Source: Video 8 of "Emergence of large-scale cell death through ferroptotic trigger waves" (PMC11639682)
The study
The authors study ferroptosis, an iron- and lipid-peroxidation-dependent form of cell death, in cultured human cells and embryonic chicken limbs. They film where and when cells die, and alter reactive oxygen species (ROS) feedback loops chemically and genetically.

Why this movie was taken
It tests a genetic change to NADPH oxidase (NOX) signalling, one of those loops. Human RPE-1 retinal pigment epithelial cells stably express mCherry (left, "Control") or extra ERK2 as ERK2-P2A-eGFP (right, "ERK2"). In the standard assay, cells receive erastin (10 µM, blocks cystine uptake) and, 8 h later, blue light (432 nm) on a small area, marked by the red dashed circle. Nuclei are stained with a far-red DNA dye (siR-DNA), shown cyan to white; brighter means cell death. White outlines appear to be borders of the dead area at successive times. Tiled widefield images, generally 1 h apart; the printed clock, presumably from illumination, ends at 11 h. Scale bar 400 µm. A title card comes first.

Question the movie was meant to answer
Where and when do cells die after local illumination, and does this differ between control and ERK2-overexpressing cells?

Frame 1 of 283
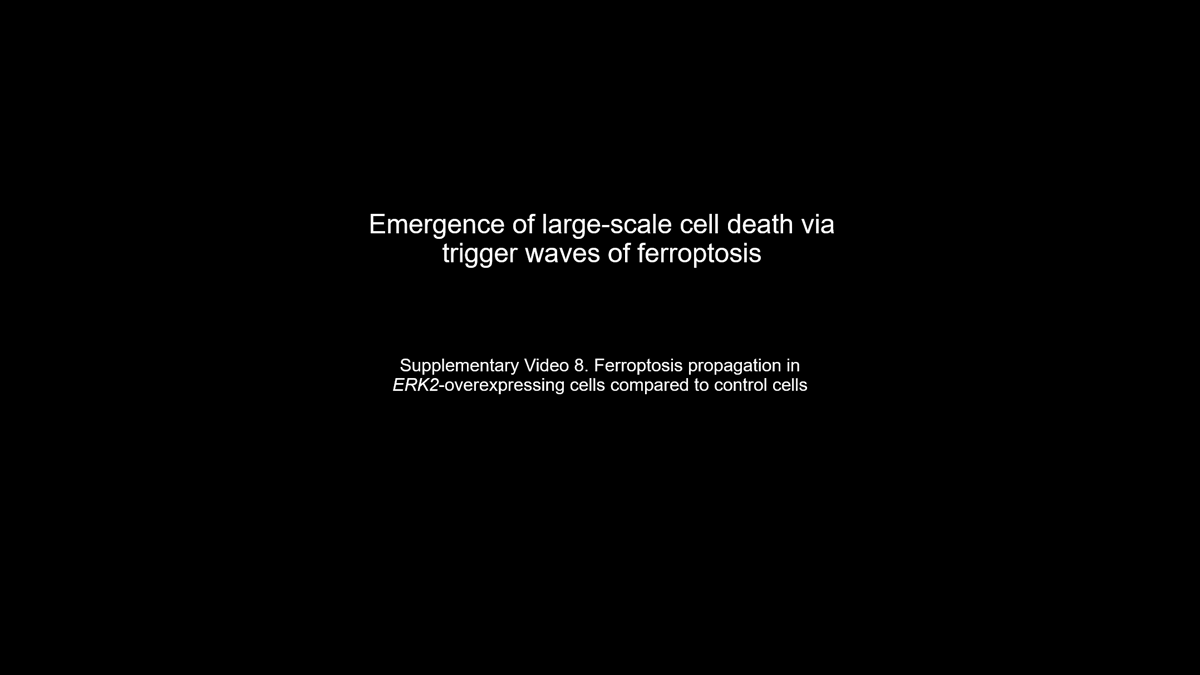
The system is a sheet of human RPE-1 epithelial cells whose membranes are held just short of runaway lipid peroxidation. Normally these cells import cystine through system xc⁻ to make glutathione, which GPX4 uses to detoxify lipid peroxides. Erastin blocks that import, so glutathione falls and iron-driven peroxidation meets less resistance. Blue light on a small patch should then add enough ROS to kill cells there, probably through photosensitised oxidation.

The question is whether that death stays local or recruits neighbours. In a trigger wave, each cell would amplify ROS through positive feedback and push the next past its threshold, so the front would advance at steady speed without fading, unlike a diffusing signal. NOX enzymes make superoxide and could supply such feedback. Extra ERK2 tests that loop against mCherry controls; in other work ERK signalling can either promote or restrain ferroptosis, so its direction should be read from the death fronts. siR-DNA will report death as brighter nuclei, when membranes fail and dye entry probably rises.

No cells are visible yet: this frame is a title card naming ferroptosis propagation and trigger waves. That is the authors' conclusion, and the state of either population remains to be seen.

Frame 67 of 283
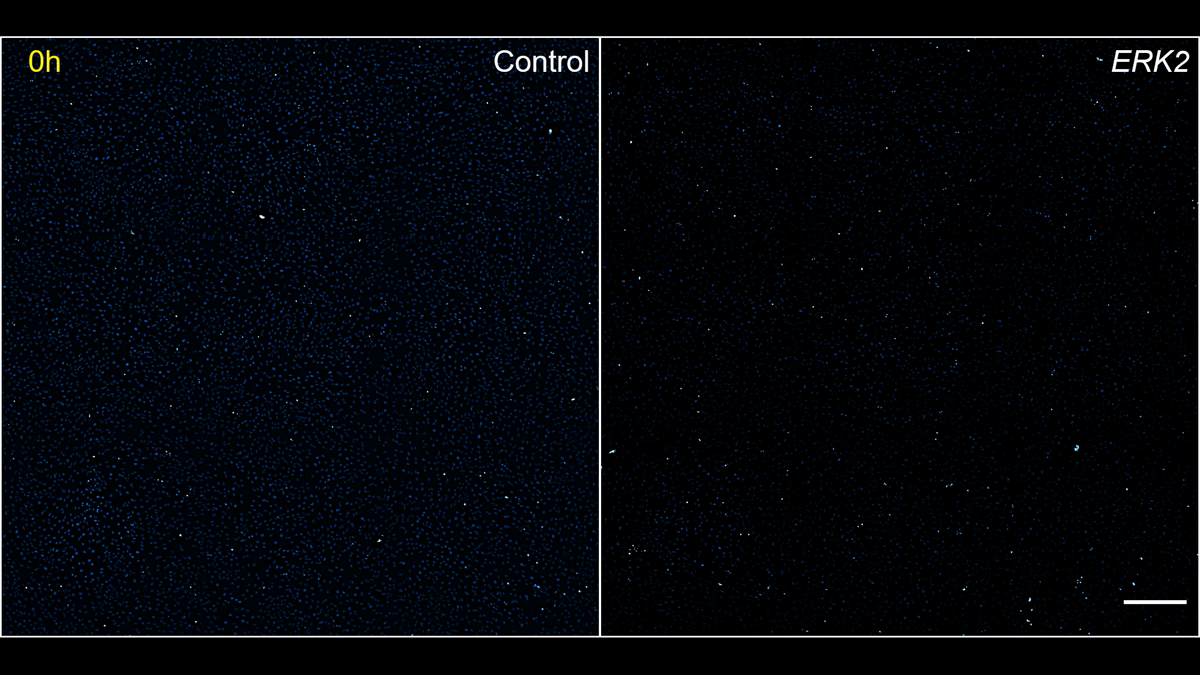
Both RPE-1 populations are still almost entirely alive at 0 h, although, if the clock starts at illumination, they have already had about 8 h of erastin. Cystine starvation alone has therefore not caused mass death, which fits glutathione being depleted without most membranes having failed. The cells form broad sheets of dim siR-DNA nuclei, close enough together for a signal to pass between neighbours.

Scattered bright nuclei are present in both populations, mostly alone or in tiny clumps. Some are probably cells that have died spontaneously, while others may be mitotic cells with condensed chromatin. None sits inside a broad patch of death, so there is no sign yet of a spreading front.

The ERK2 nuclei are dimmer overall, which may reflect dye loading or mCherry bleed-through in controls, so it is not evidence of better survival. Any ERK2 effect must be judged from how far each population's death spreads from here.

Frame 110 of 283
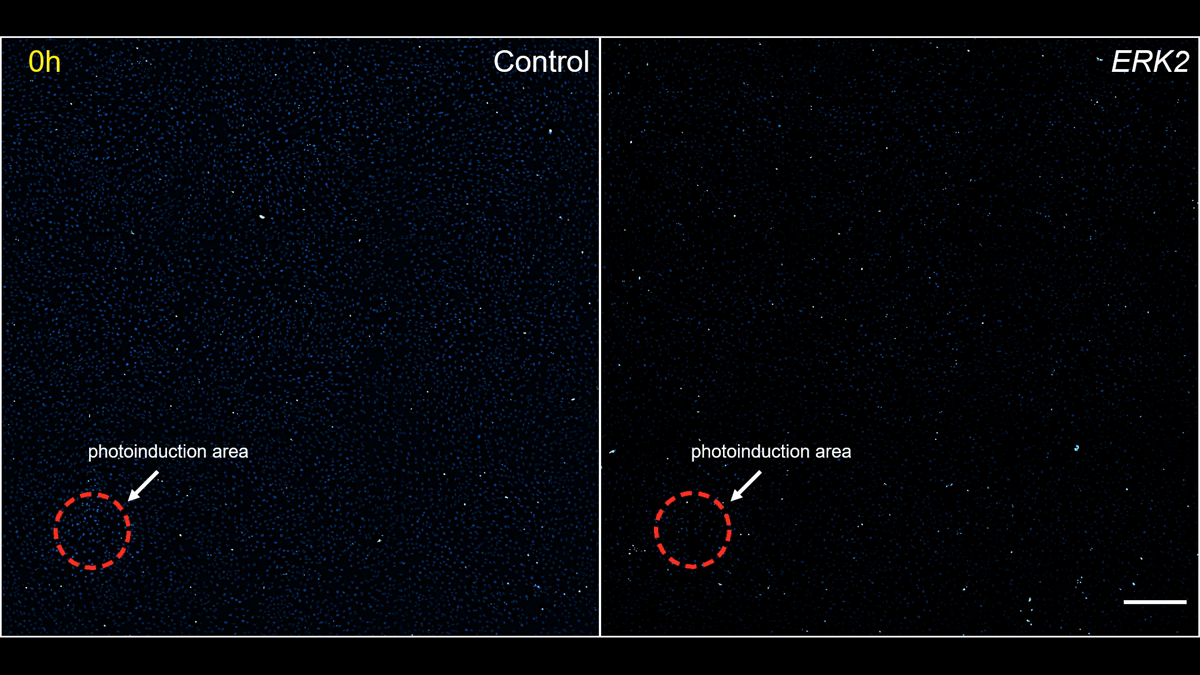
Neither population has changed, because this is still the 0 h image; the marks now show which RPE-1 cells receive the blue-light trigger. In both sheets the target is a patch roughly 480 µm across, many cell diameters wide, so a whole group of neighbours is stressed together. Nearly all nuclei inside it are still dim with siR-DNA, so the targeted cells have not died en masse. Nuclei in and around the patch look slightly brighter than their surroundings, most clearly in controls; this could be denser cells or an early effect of the light, and one time point cannot separate them.

The patch lies near one corner, leaving millimetres of erastin-treated but unilluminated cells beyond it. Death confined to the circle would point to direct photodamage, whereas death far outside it would require cells to pass on a signal. The few bright nuclei already near the ERK2 patch should be counted as background.

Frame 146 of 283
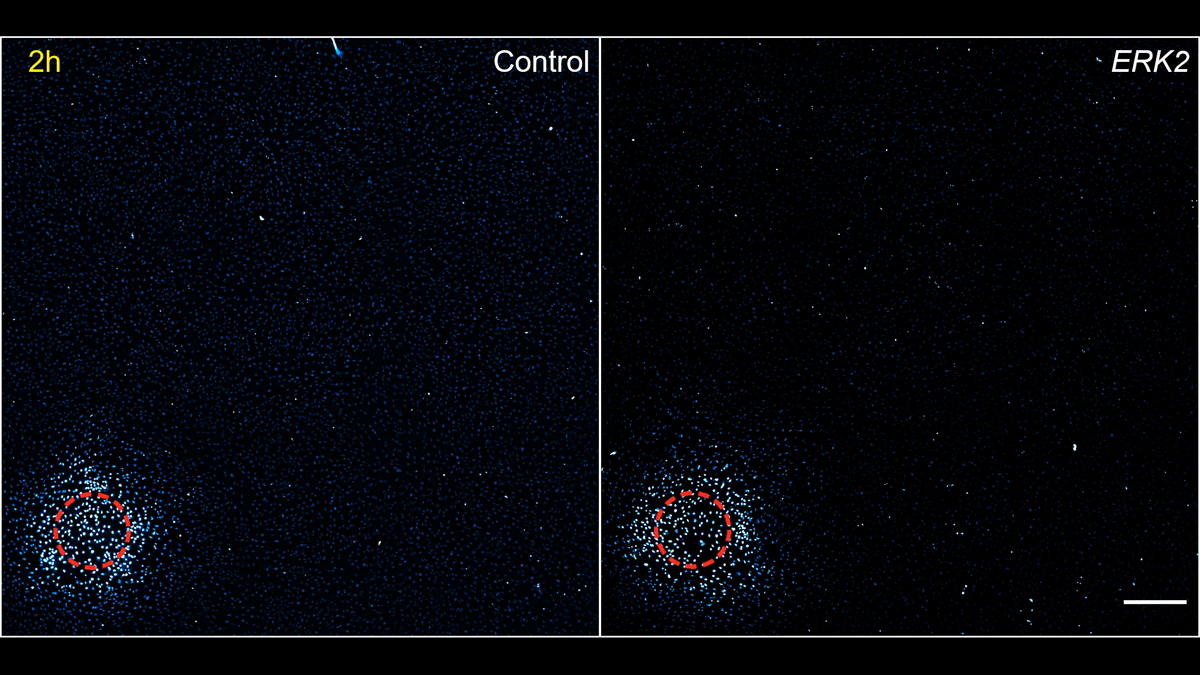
The illuminated RPE-1 cells are now dying in both populations, and death has spread to cells outside the patch. At 1 h, siR-DNA had risen only moderately, both inside the circle and in a surrounding halo. By 2 h most nuclei within it are very bright, as are many roughly 150-200 µm beyond its edge. The delay fits lipid peroxides building up until membranes fail and dye floods in, rather than instant photodamage.

Nuclei grade from bright near the circle to faintly raised further out, so the outer cells are probably earlier in the same process. Cells may be passing on ROS or peroxidation, but scattered blue light could also have primed this margin, especially as it brightened with the centre at 1 h. Continued advance into clearly unlit cells would favour relay.

Extra ERK2 has not blocked initiation: both dead zones are similar in size, and distant cells remain dim. Any effect on propagation is still unresolved.

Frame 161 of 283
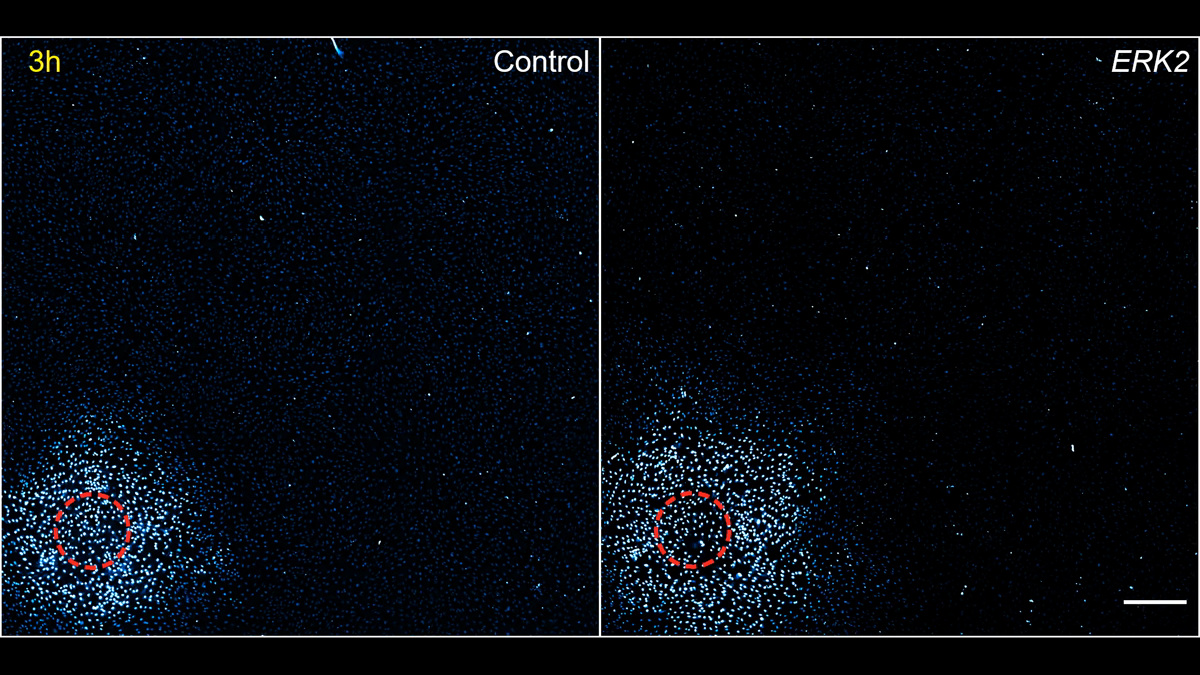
Death is now moving outward through both RPE-1 sheets, and for the first time it is moving faster in the ERK2 cells. Cells that had only faintly raised siR-DNA at 2 h are now fully bright, and a new faint margin has formed in cells that were still dim. The halo therefore seems to mark cells on their way to death. This favours a relay, with dying cells pushing glutathione-depleted neighbours past their peroxidation threshold, over scattered light alone, although different light doses could also stagger death.

In one hour the densely bright zone gained roughly 200 µm in controls and nearer 300 µm with extra ERK2, a lead of only about 0.1 mm so far. Across both edges, siR-DNA falls off over much the same distance, so ERK2 cells do not yet look more abrupt in dying; it is their front that has moved further. Extra ERK2 probably strengthens NOX-driven ROS feedback, so each cell commits sooner, but a difference in cell state could look the same. Since one interval cannot establish front speed, later advance must show whether the lead holds. Far cells remain dim in both.

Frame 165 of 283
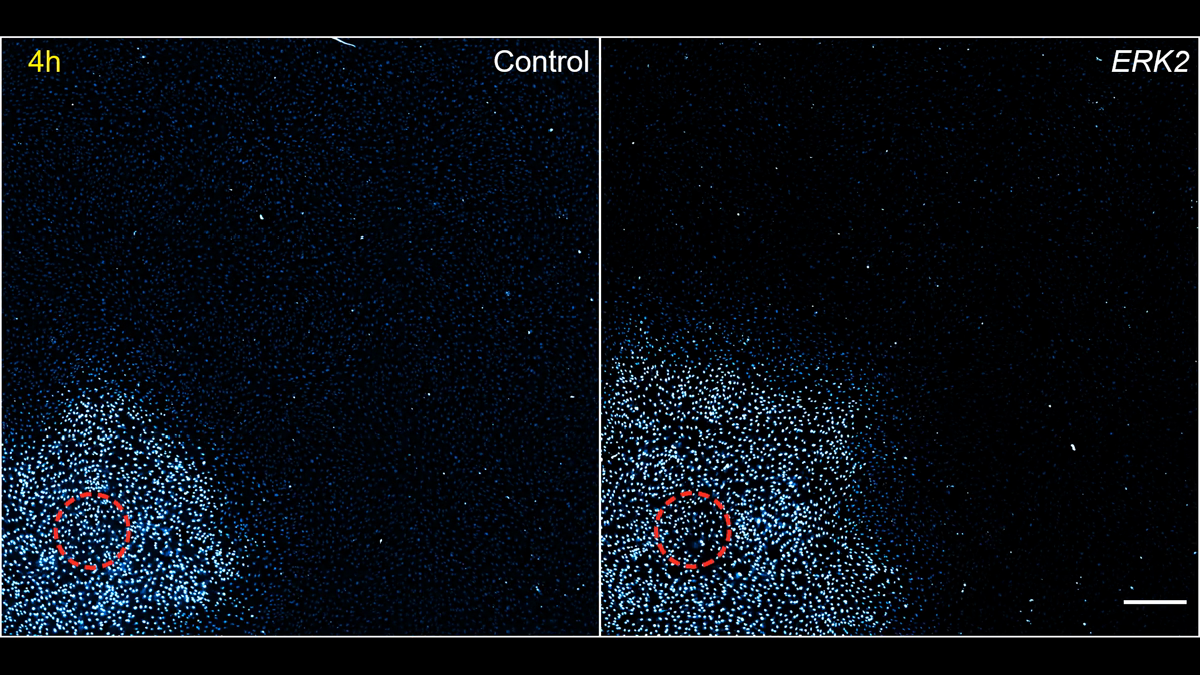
Ferroptosis is still advancing through both RPE-1 sheets without slowing, and the ERK2 cells have widened their lead. Nuclei that were in the faint siR-DNA margin at 3 h are now fully bright, and a new margin of partly raised nuclei lies beyond them, so each halo again foretold which cells would die next. The bright zone gained about 200 µm in controls, as in the previous hour, and roughly 350-450 µm with extra ERK2, reaching about 0.9 mm and at least 1 mm from the circle's centre.

A passively diffusing killer should weaken and slow with distance. Sustained advance instead favours cells regenerating the signal, and scattered light is a poorer explanation this far out. Extra ERK2 probably raises NOX-driven ROS production, so neighbours reach the peroxidation threshold sooner, though ROS is not measured here and clone differences remain possible. Distant cells stay dim, so erastin alone is not yet killing them en masse.

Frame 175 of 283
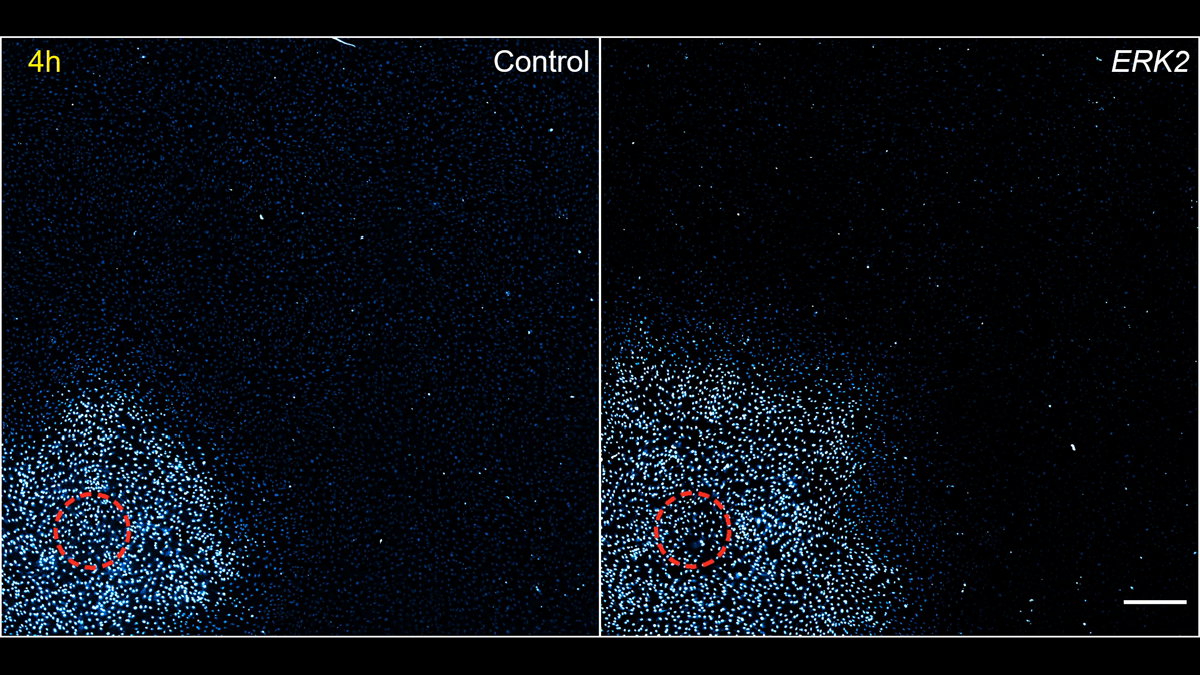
Neither RPE-1 population has visibly changed, because this is still the 4 h image: the same nuclei are bright with siR-DNA and both death fronts are where they were. The hold is in the movie, not the biology, so it doesn't mean ferroptosis has paused, and it adds nothing to the front-speed estimates.

The still image does show that commitment to death is graded across each margin. Fully bright nuclei give way to partly raised ones over a few hundred micrometres, so cells at the edge probably cross the peroxidation threshold at somewhat different times rather than in one sharp row. Both fronts are also slightly uneven, perhaps reflecting local differences in cell density or glutathione reserve. The next time point must show whether these partly raised cells die next and whether the ERK2 lead keeps growing.

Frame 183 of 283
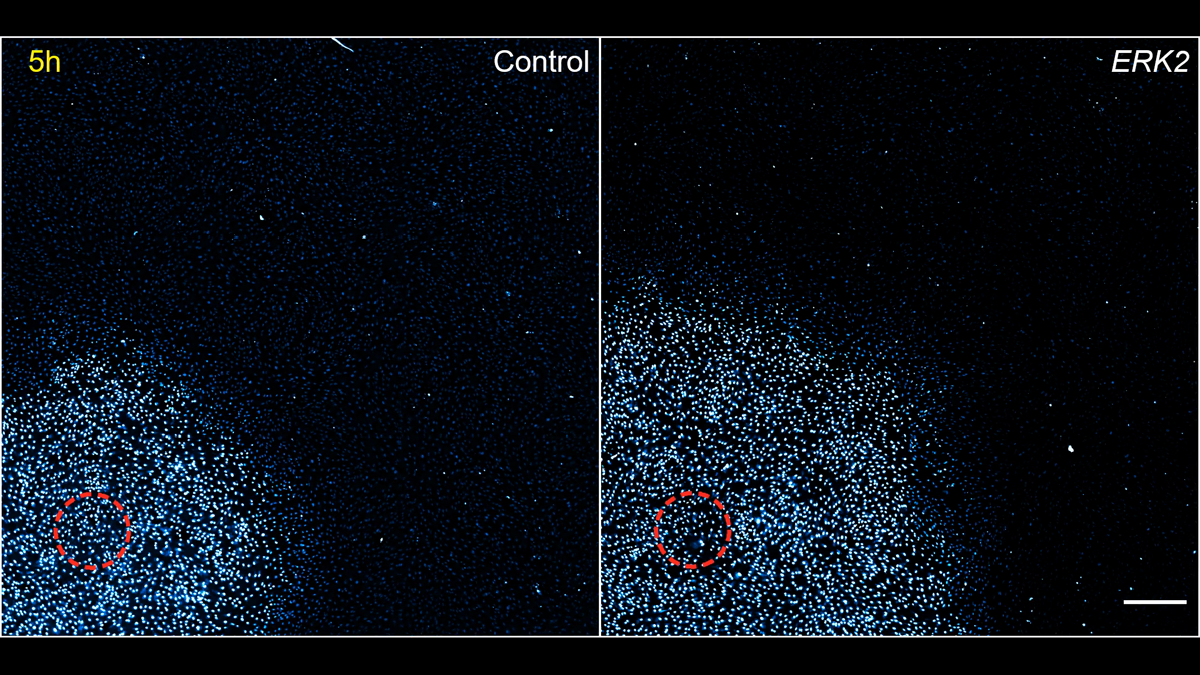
Ferroptosis has taken another step outward in both RPE-1 populations, and the 4 h margin cells have died as expected: nuclei that were partly raised with siR-DNA are now fully bright, with a fresh faint margin beyond them. The control front gained roughly 200-250 µm, about the same as in each of the previous two hours, and lies over 1 mm from the circle's centre. This steadiness fits a trigger wave, in which each dying cell regenerates the oxidative signal instead of merely passing on a diluting one.

The ERK2 front gained about 350 µm, a little less than in the last hour and more than in the one before, and lies about 1.5 mm out, nearly 0.4 mm ahead of controls. ERK2 cells are therefore widening their lead by a moderate speed difference, not by continual acceleration. Extra ERK2 probably strengthens NOX-driven feedback, shortening each cell's time to threshold, although neither ERK activity nor ROS is measured here. Distant cells in both sheets remain dim.

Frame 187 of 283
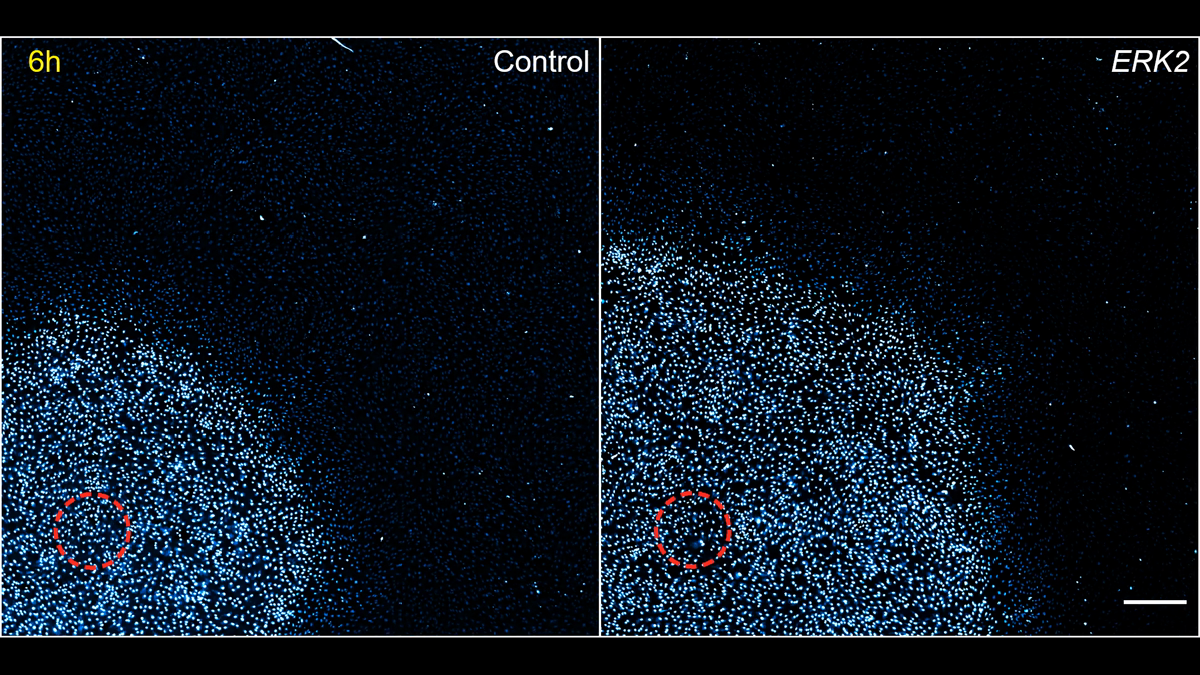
Ferroptosis continues outward at undiminished pace in both RPE-1 populations, with cells in the 5 h margins now fully bright with siR-DNA and dimmer, partly raised neighbours ahead of them. The control front gained roughly 250-300 µm, reaching about 1.3-1.5 mm from the circle's centre. The ERK2 front gained about 300-400 µm, varying along its edge, and lies near 1.8-2.0 mm. This distance without weakening supports each newly recruited cell renewing the oxidative signal.

The ERK2 lead is now about 0.5 mm, roughly 0.1 mm more than an hour ago, as expected if extra ERK2 makes each relay step faster, probably through stronger NOX feedback.

ERK2 cells beyond a small cell-poor gap at the former front, about 100 µm across, have also brightened. In other work ferroptotic waves jump gaps of more than 100 µm without cell-cell adhesion [PMC13440254], so the signal may have diffused across, but this gap is ringed by cells and death could equally have gone around it. Behind both fronts, dead nuclei mostly hold position and stay bright, consistent with an irreversible, one-way wave. Distant cells remain dim.

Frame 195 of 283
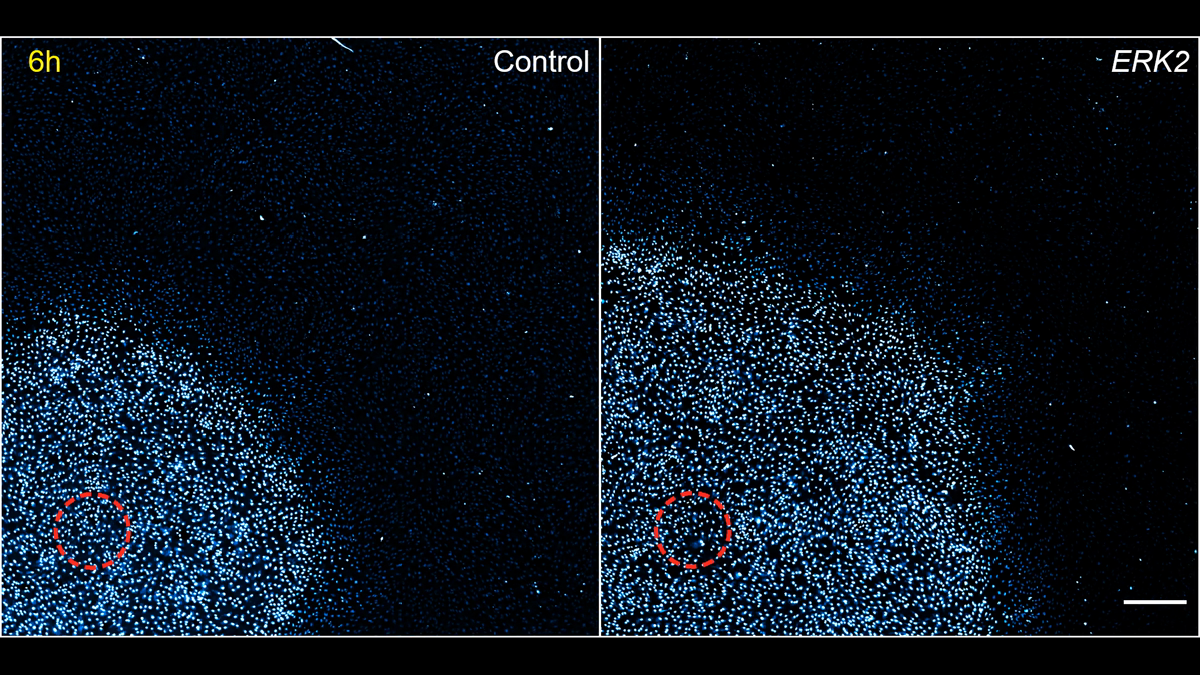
Neither RPE-1 population visibly changed, because this is still the 6 h image: the same nuclei are bright with siR-DNA and both margins are where they were. The hold says nothing about whether ferroptosis is slowing.

The still image does show that death has travelled about equally far in every visible direction from the illuminated patch, roughly 1.3-1.5 mm in controls and 1.8-2.0 mm with extra ERK2. Each front is therefore close to an arc centred on the trigger. This fits cells passing the signal to neighbours on all sides at similar speed, and argues against medium flow carrying a killing factor one way. Since the ERK2 lead is present all along the arc, it probably reflects a property of the whole population, such as stronger NOX feedback, rather than one locally sensitive region. Crowding is unlikely to explain it, because dead nuclei are equally dense in both sheets, about 600 per mm². Other differences between the lines could still contribute.

